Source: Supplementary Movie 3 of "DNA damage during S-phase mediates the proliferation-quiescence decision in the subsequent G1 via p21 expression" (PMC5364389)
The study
The authors tag the CDK inhibitor p21 at its own gene with GFP in hTert-RPE1 cells (non-transformed human cells), follow single living cells through the cell cycle, and ask what controls p21 level and how p21 relates to the choice between proliferating and arresting.

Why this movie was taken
P21 is a transcriptional target of p53. To test how p21 depends on p53, asynchronous cells were given 5 µM Nutlin-3, an inhibitor that stabilises p53 protein, at time zero. A separate movie shows the DMSO control. Red is mRuby-PCNA, used to read cell cycle phase (bright nuclear foci mark S-phase; even nuclear signal outside it). Green is p21-GFP; red and green together look yellow. Single panel, spinning disk confocal, 20x objective, one frame every 10 min; the printed clock (h:min:s) runs from 0 to 29 h 50 min. No scale bar is given.

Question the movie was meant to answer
Does p21-GFP level change after Nutlin-3 is added, when, and does this depend on the cell cycle phase each cell is in?

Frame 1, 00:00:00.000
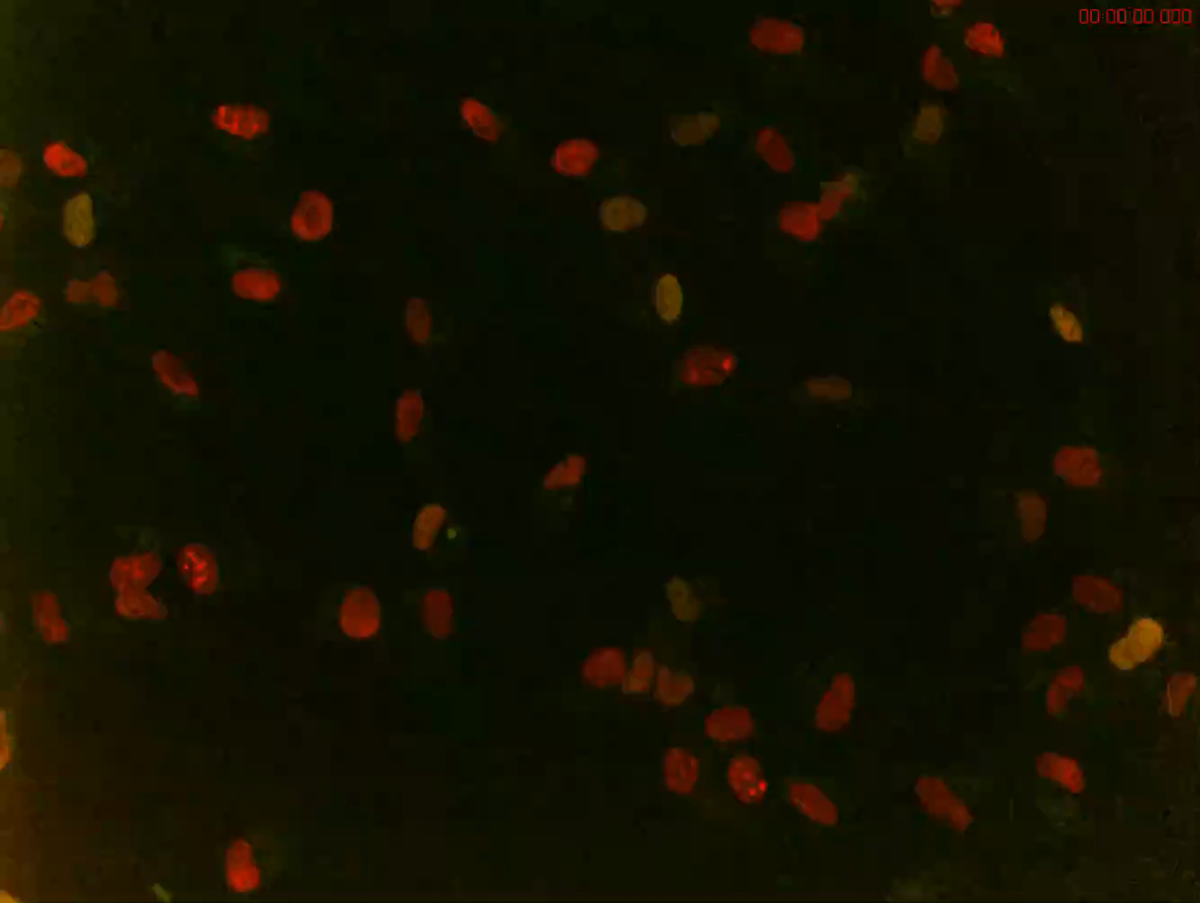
These RPE1 cells are cycling out of step, and each carries its own p21 level before Nutlin-3 has had time to act. p21 blocks cyclin-CDK complexes, so its level helps decide whether a cell proliferates or arrests. Normally MDM2 binds p53 and sends it for destruction, keeping p21 transcription low. Nutlin-3 occupies the p53-binding pocket of MDM2, so p53 should build up and drive the tagged p21 gene. Production is only half the balance: in other work, CRL4-Cdt2 destroys p21 on DNA-loaded PCNA during S-phase, so replicating cells may resist the rise.

Most nuclei now show PCNA with little p21-GFP. A minority, roughly ten, already hold clear nuclear p21, strongest in two touching nuclei near one edge of the field. This p21 predates the drug and probably reflects spontaneous p53 activity, for example after replication damage. Several p21-positive nuclei have dim PCNA, which fits cells resting in G0/G1, though one frame cannot prove it. A few nuclei carry bright PCNA foci, coarse ones suggesting late S-phase, and these lack evident p21. Evenly labelled nuclei could be in G1 or G2; only their histories will separate them.

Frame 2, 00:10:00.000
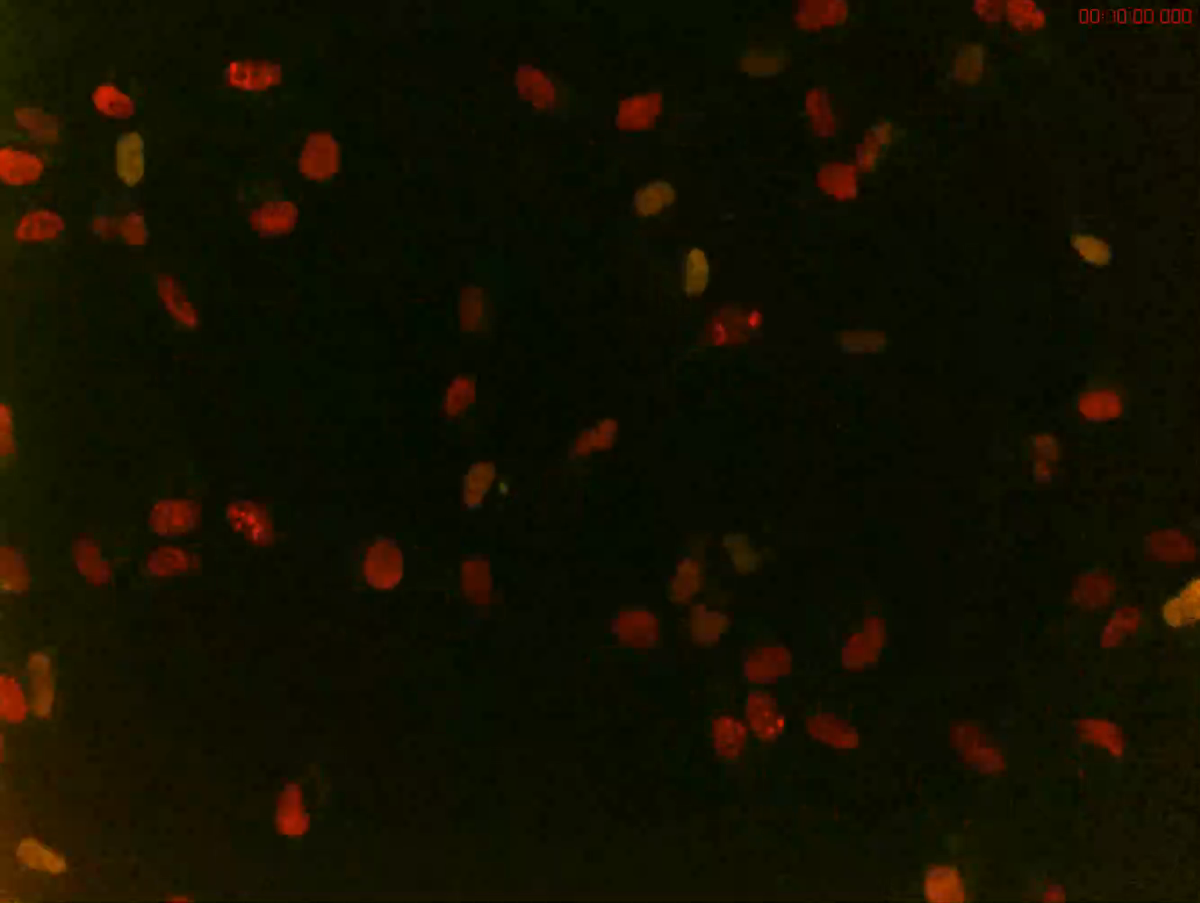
The cells have not visibly changed their p21 output after ten minutes in Nutlin-3. Nuclei that began with p21-GFP keep roughly the same level, and those that began without it still show PCNA alone. That delay is expected even if the drug has already reached MDM2: p53 must accumulate, the p21 gene must be transcribed and translated, and the GFP must fold and mature before a nucleus brightens. Stable p53 could therefore already be rising unseen.

The p21-positive nuclei now seen along one edge are not new responders; the whole field shifted between frames, bringing in some neighbours and losing others, so the shared displacement is not migration either.

The cells with coarse PCNA foci keep them and still lack evident p21, so their replication sites persist. Ten minutes is short compared with an S-phase of several hours, so this does not yet test whether replicating cells resist the drug.

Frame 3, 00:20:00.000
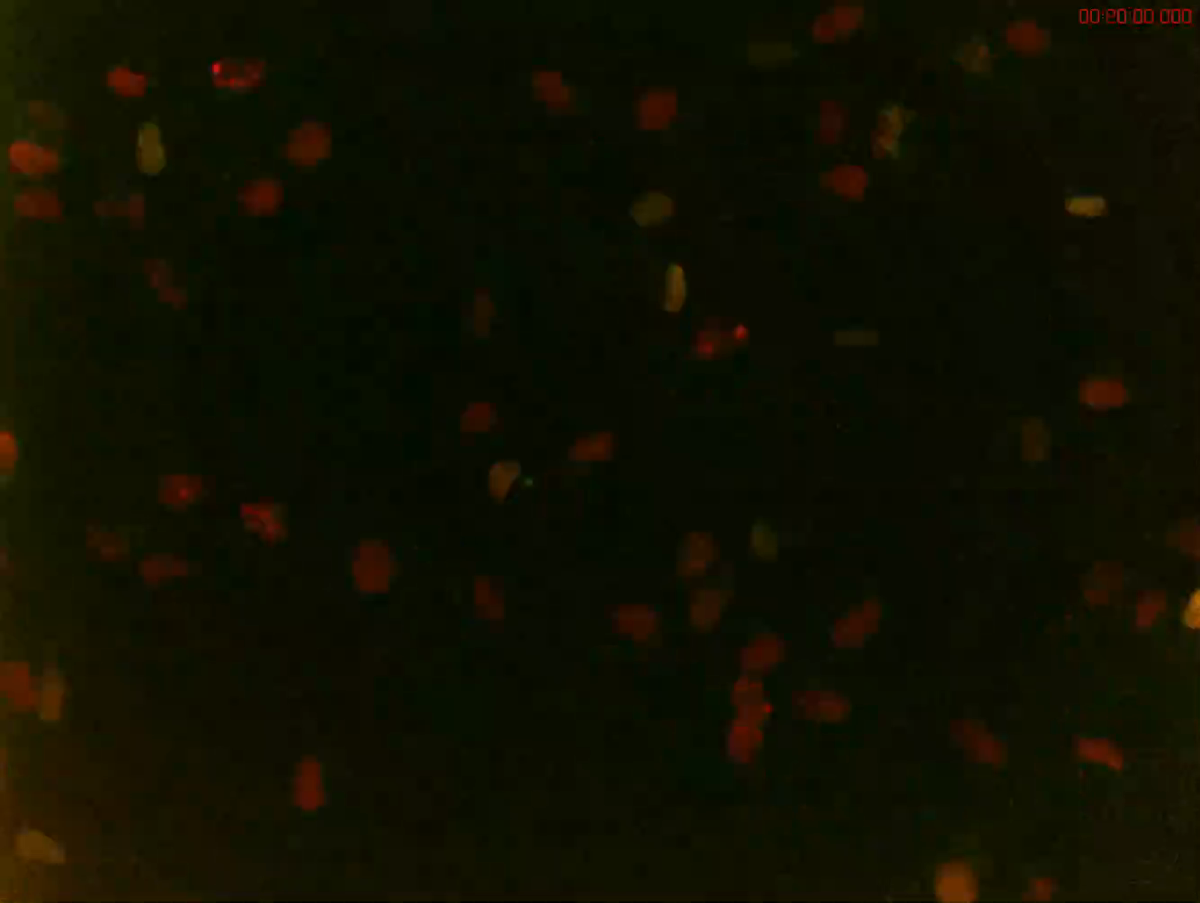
The cells still show no convincing p21 response twenty minutes into Nutlin-3. The nuclei that began with p21-GFP remain the clear positives, and most others still show PCNA alone. PCNA looks weaker in almost every nucleus at once, which points to a dimmer, less detailed frame rather than cells losing the protein.

Two weakly labelled cells, one in the close pair near the upper edge and one toward the right side, look richer in p21 relative to PCNA than before. They could be early responders, but a drop in PCNA signal alone would shift that ratio, so they need to keep brightening to count. The lag still fits a pathway in which p53 must build up and new p21-GFP must be made and mature.

Several cells keep bright PCNA foci without evident p21, so they are still replicating. With their non-replicating neighbours mostly unchanged too, this cannot yet be credited to p21 destruction in S-phase.

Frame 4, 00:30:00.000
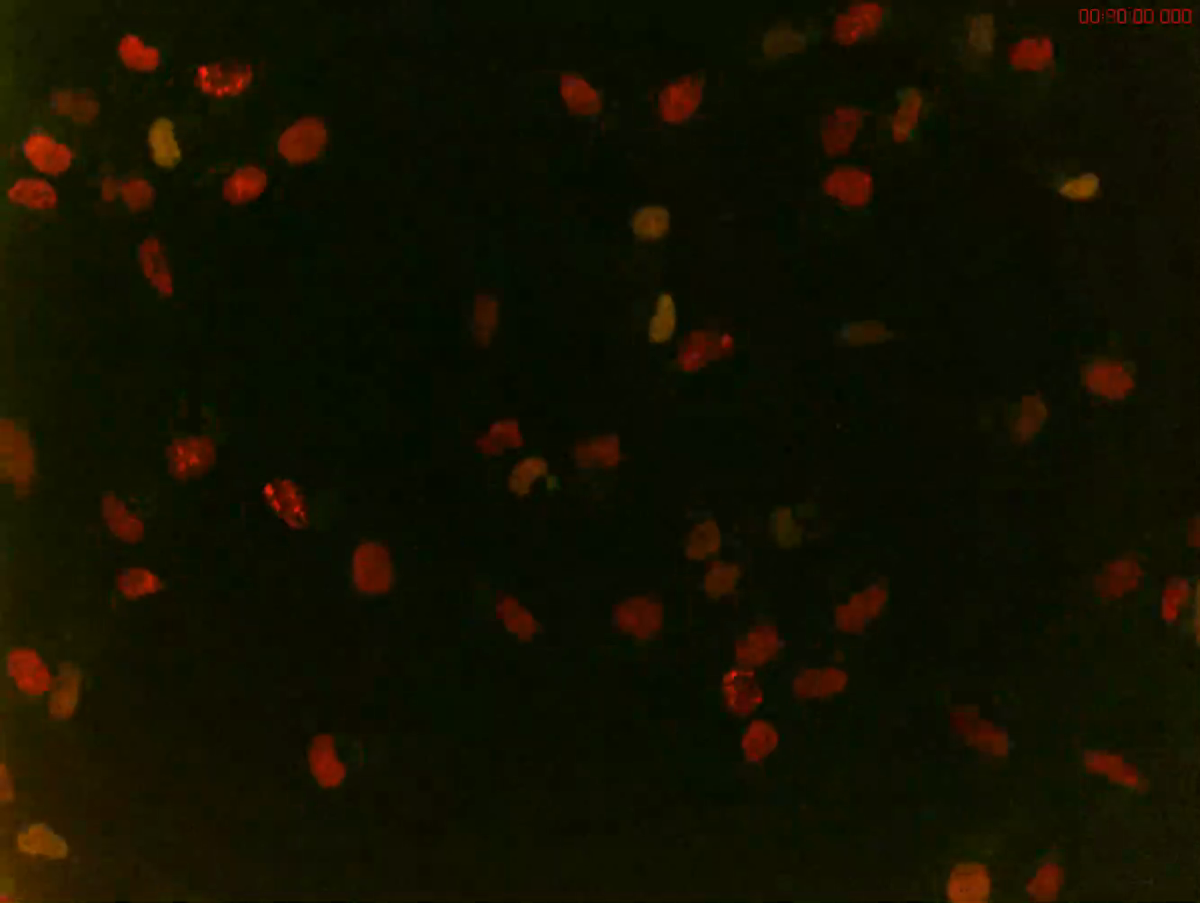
The cells still show no dependable p21 response at thirty minutes, so p53 signalling, if already rising, has not yet produced visible p21-GFP. PCNA has regained its earlier brightness in almost every nucleus, confirming that the previous dip was a poor frame. The two possible early responders fail the test: the cell in the upper pair is again dominated by PCNA, and the one toward the right has not kept brightening. Their apparent gain in p21 probably came from that dip. The cells that began with p21 hold about the same level.

The recovered detail shows at least four cells in S-phase, their PCNA gathered into distinct foci where replication machinery is concentrated. In some, the foci are large or lie along the nuclear rim, a pattern that in other work marks mid to late S-phase. None has evident p21, but neither do most evenly labelled neighbours, so resistance to the drug in S-phase remains untested.

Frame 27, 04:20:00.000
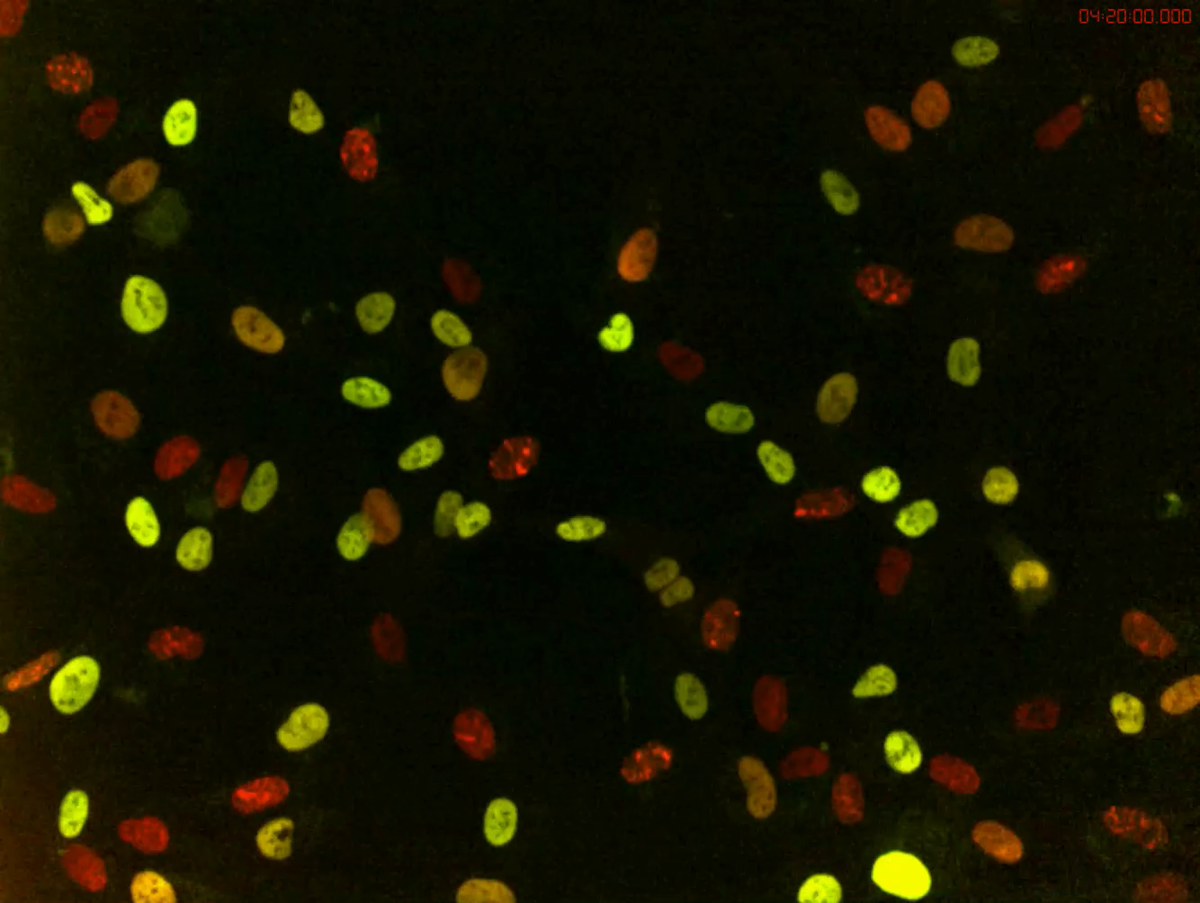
The p53 pathway has now switched on p21 across much of the population. In cells without PCNA foci, p21-GFP mostly began to climb between 1:30 and 2:30 after Nutlin-3 and was obvious by 3 h. Over a quarter of nuclei now exceed any starting level. The lag fits p53 build-up followed by p21 synthesis and GFP maturation.

The response divides by cell cycle phase. Cells with distinct PCNA foci stay low in p21, even beside bright neighbours, so replicating cells do resist. Five followed nuclei lost their foci between about 1:50 and 3:50, and in each p21 roughly doubled within 30 minutes. Another lost its foci near 0:50 but stayed low until at least 2:20, so leaving S-phase lets p21 rise only once the p53 response is active. CRL4-Cdt2 destruction of p21 on DNA-loaded PCNA is the likely brake (PMC8871960), although weaker transcription is not excluded. Some PCNA-only nuclei without foci may be in early S-phase.

Division continues. Several cells spread their nuclear signal through the cell body and split into paired nuclei, near 1:30-2:00, 2:50-3:10 and 3:30-4:10. These cells already carried some p21, so this level does not stop cells entering mitosis.

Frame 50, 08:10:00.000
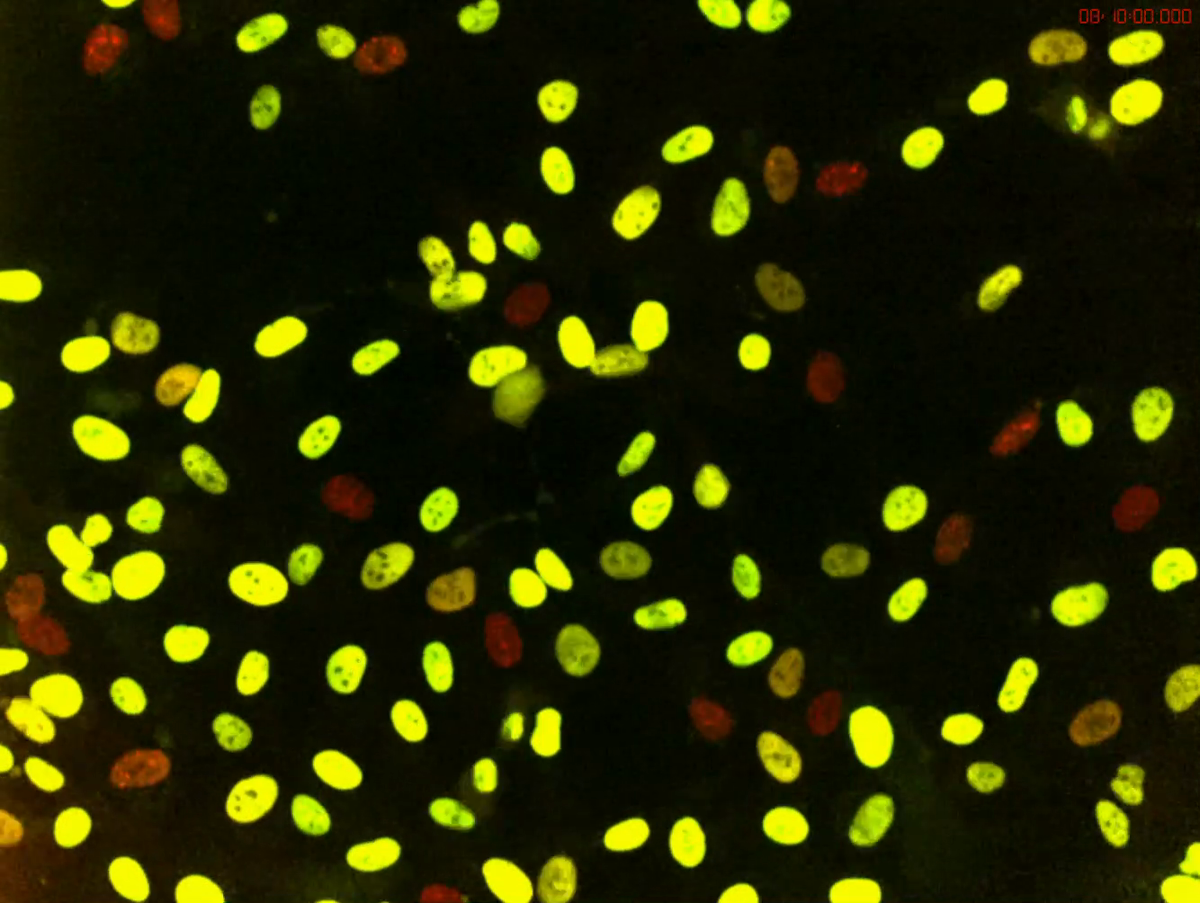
The p53 response has deepened and become the majority state: more than three quarters of nuclei are now strongly p21-positive, many so bright that the display is saturated and would hide any further rise. The PCNA-only minority has shrunk to under twenty, and few of these still have distinct foci.

S-phase exit visibly drains this minority. Ten followed nuclei lost their foci between about 4:20 and 7:50, and p21 rose in every one within 30 minutes, as expected if PCNA-linked destruction had ended. Two that left S-phase near 7:50 gained about twice as much p21 in their first hour as those that left before 4 h, so p53-driven synthesis had probably strengthened meanwhile. High p21 should also keep G1 cells from entering S-phase to replace them, but I did not see such a cell being held back. The smooth PCNA-only nuclei may be in early S-phase with foci too fine to resolve.

Cells still complete mitosis. Cells with p21 and PCNA signal spread through the cell body round up and split into two p21-positive daughters, for example between 4:30 and 5:10, and one near the centre is in this state now. So p21 has not yet blocked every division, including in cells that clearly contain it.

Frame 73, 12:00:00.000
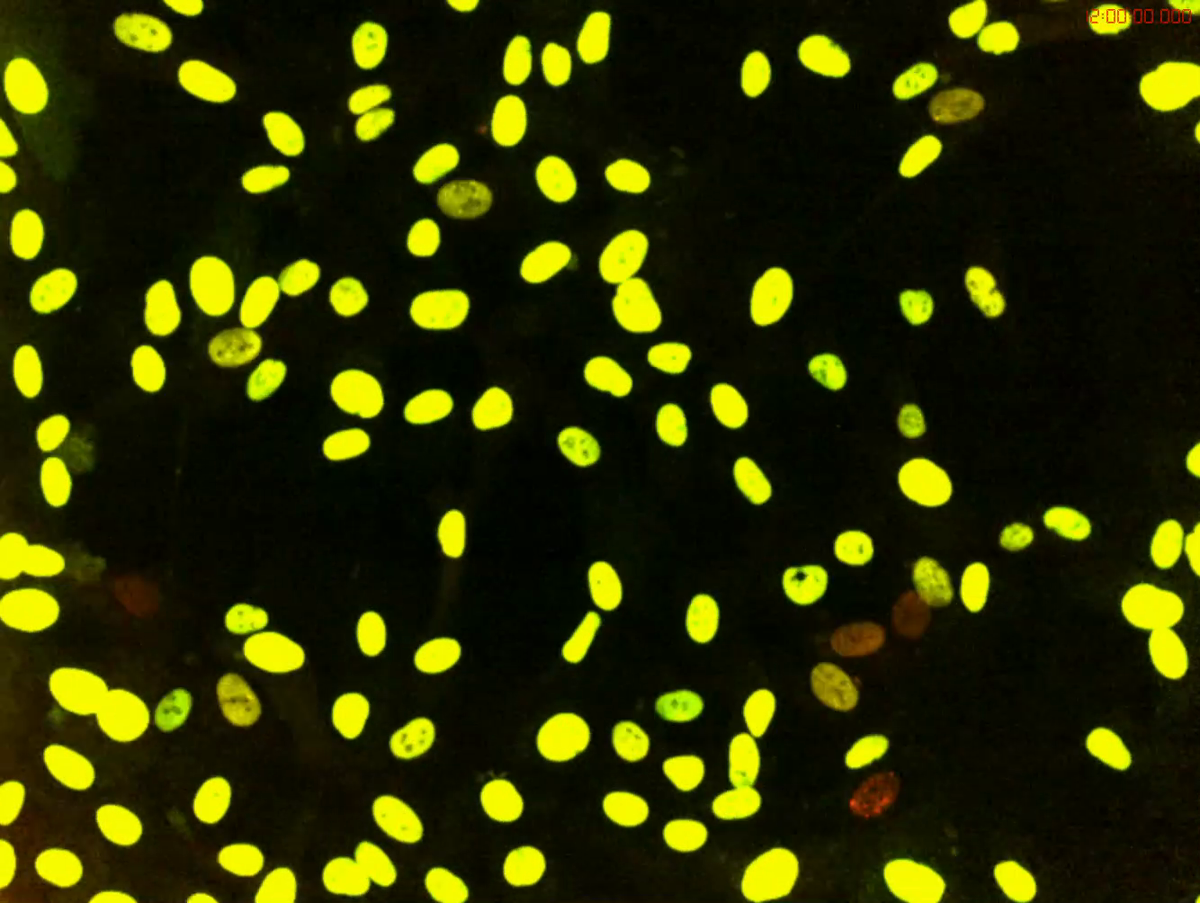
The replicating pool is nearly exhausted: only about three or four nuclei still lack strong p21-GFP, and few others are intermediate, so S-phase exits evidently outpace new entries. Shifts of the field still rule out an exact census.

One cell shows the exit directly. Its nucleus, left of centre, was PCNA-dominated and nearly smooth at 8:10, then gained coarse foci and kept a few at 10:00. By 10:40 the foci were gone and p21 was appearing; it is now clearly p21-positive. This supports my guess that smooth PCNA-only nuclei were in S-phase. The switch within 40 minutes suggests p53 was already active, so ending CRL4-Cdt2 destruction let p21 accumulate at once, though transcription was not measured. By contrast, a nucleus toward the lower right still has coarse foci and no evident p21. Of two neighbours above it, one is gaining p21.

Division has not stopped. Cells whose p21 had spread through the cell body went on to split into paired small nuclei near 8:30-9:00, 9:30-10:00 and 10:50-11:20. They entered mitosis many hours after p21 rose around them, which suggests that p21 arrests G2 cells incompletely, or only those it reaches early enough.

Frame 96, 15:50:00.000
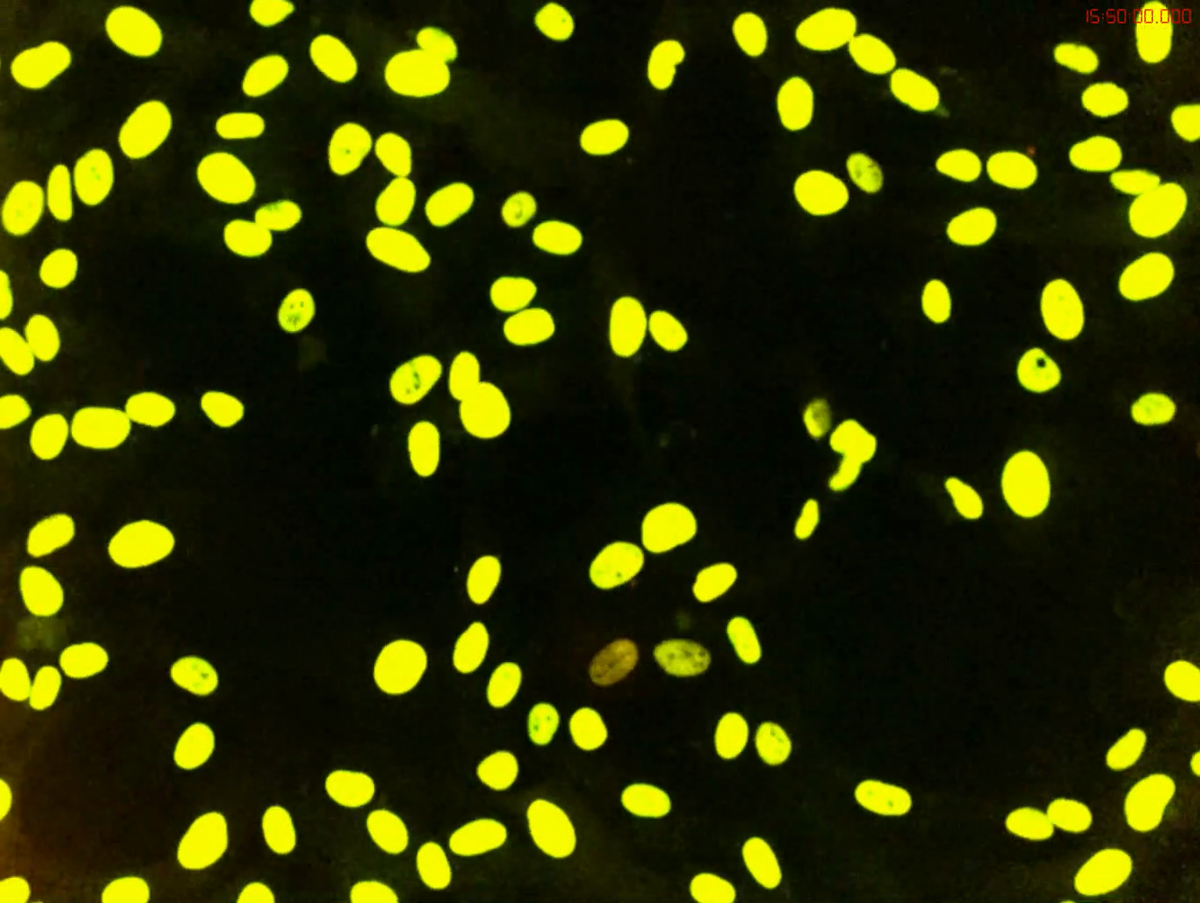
Replication has almost run out, and nearly every cell now holds strong p21. A smooth cell near the left edge turned from PCNA-only to clearly p21-containing between 12:00 and 13:20. In the lower-right group, the nucleus with coarse foci kept its last bright focus until about 13:20, with p21 already faintly visible. Its p21 then roughly doubled in 50 minutes and overtook the neighbour above it, which had started earlier but climbed more slowly. The former is now the brighter of the pair and the neighbour the PCNA-rich one. Ending PCNA-linked destruction would permit accumulation in both, so the unequal pace probably reflects different synthesis or residual destruction.

A third, smooth nucleus of that group stayed dim and PCNA-dominated as it drifted to the right edge, leaving view about 15:20.

One p21-positive cell in this group still divided, its signal spread at 12:20 and its two daughters separate by 12:50. I find no division after that, which suggests that arrest became effective only now.

The layer also began to give way. Between 15:30 and 15:40 a chain of about four nuclei crumpled and pulled away from its neighbours, too fast for crawling, so probably a contractile recoil.

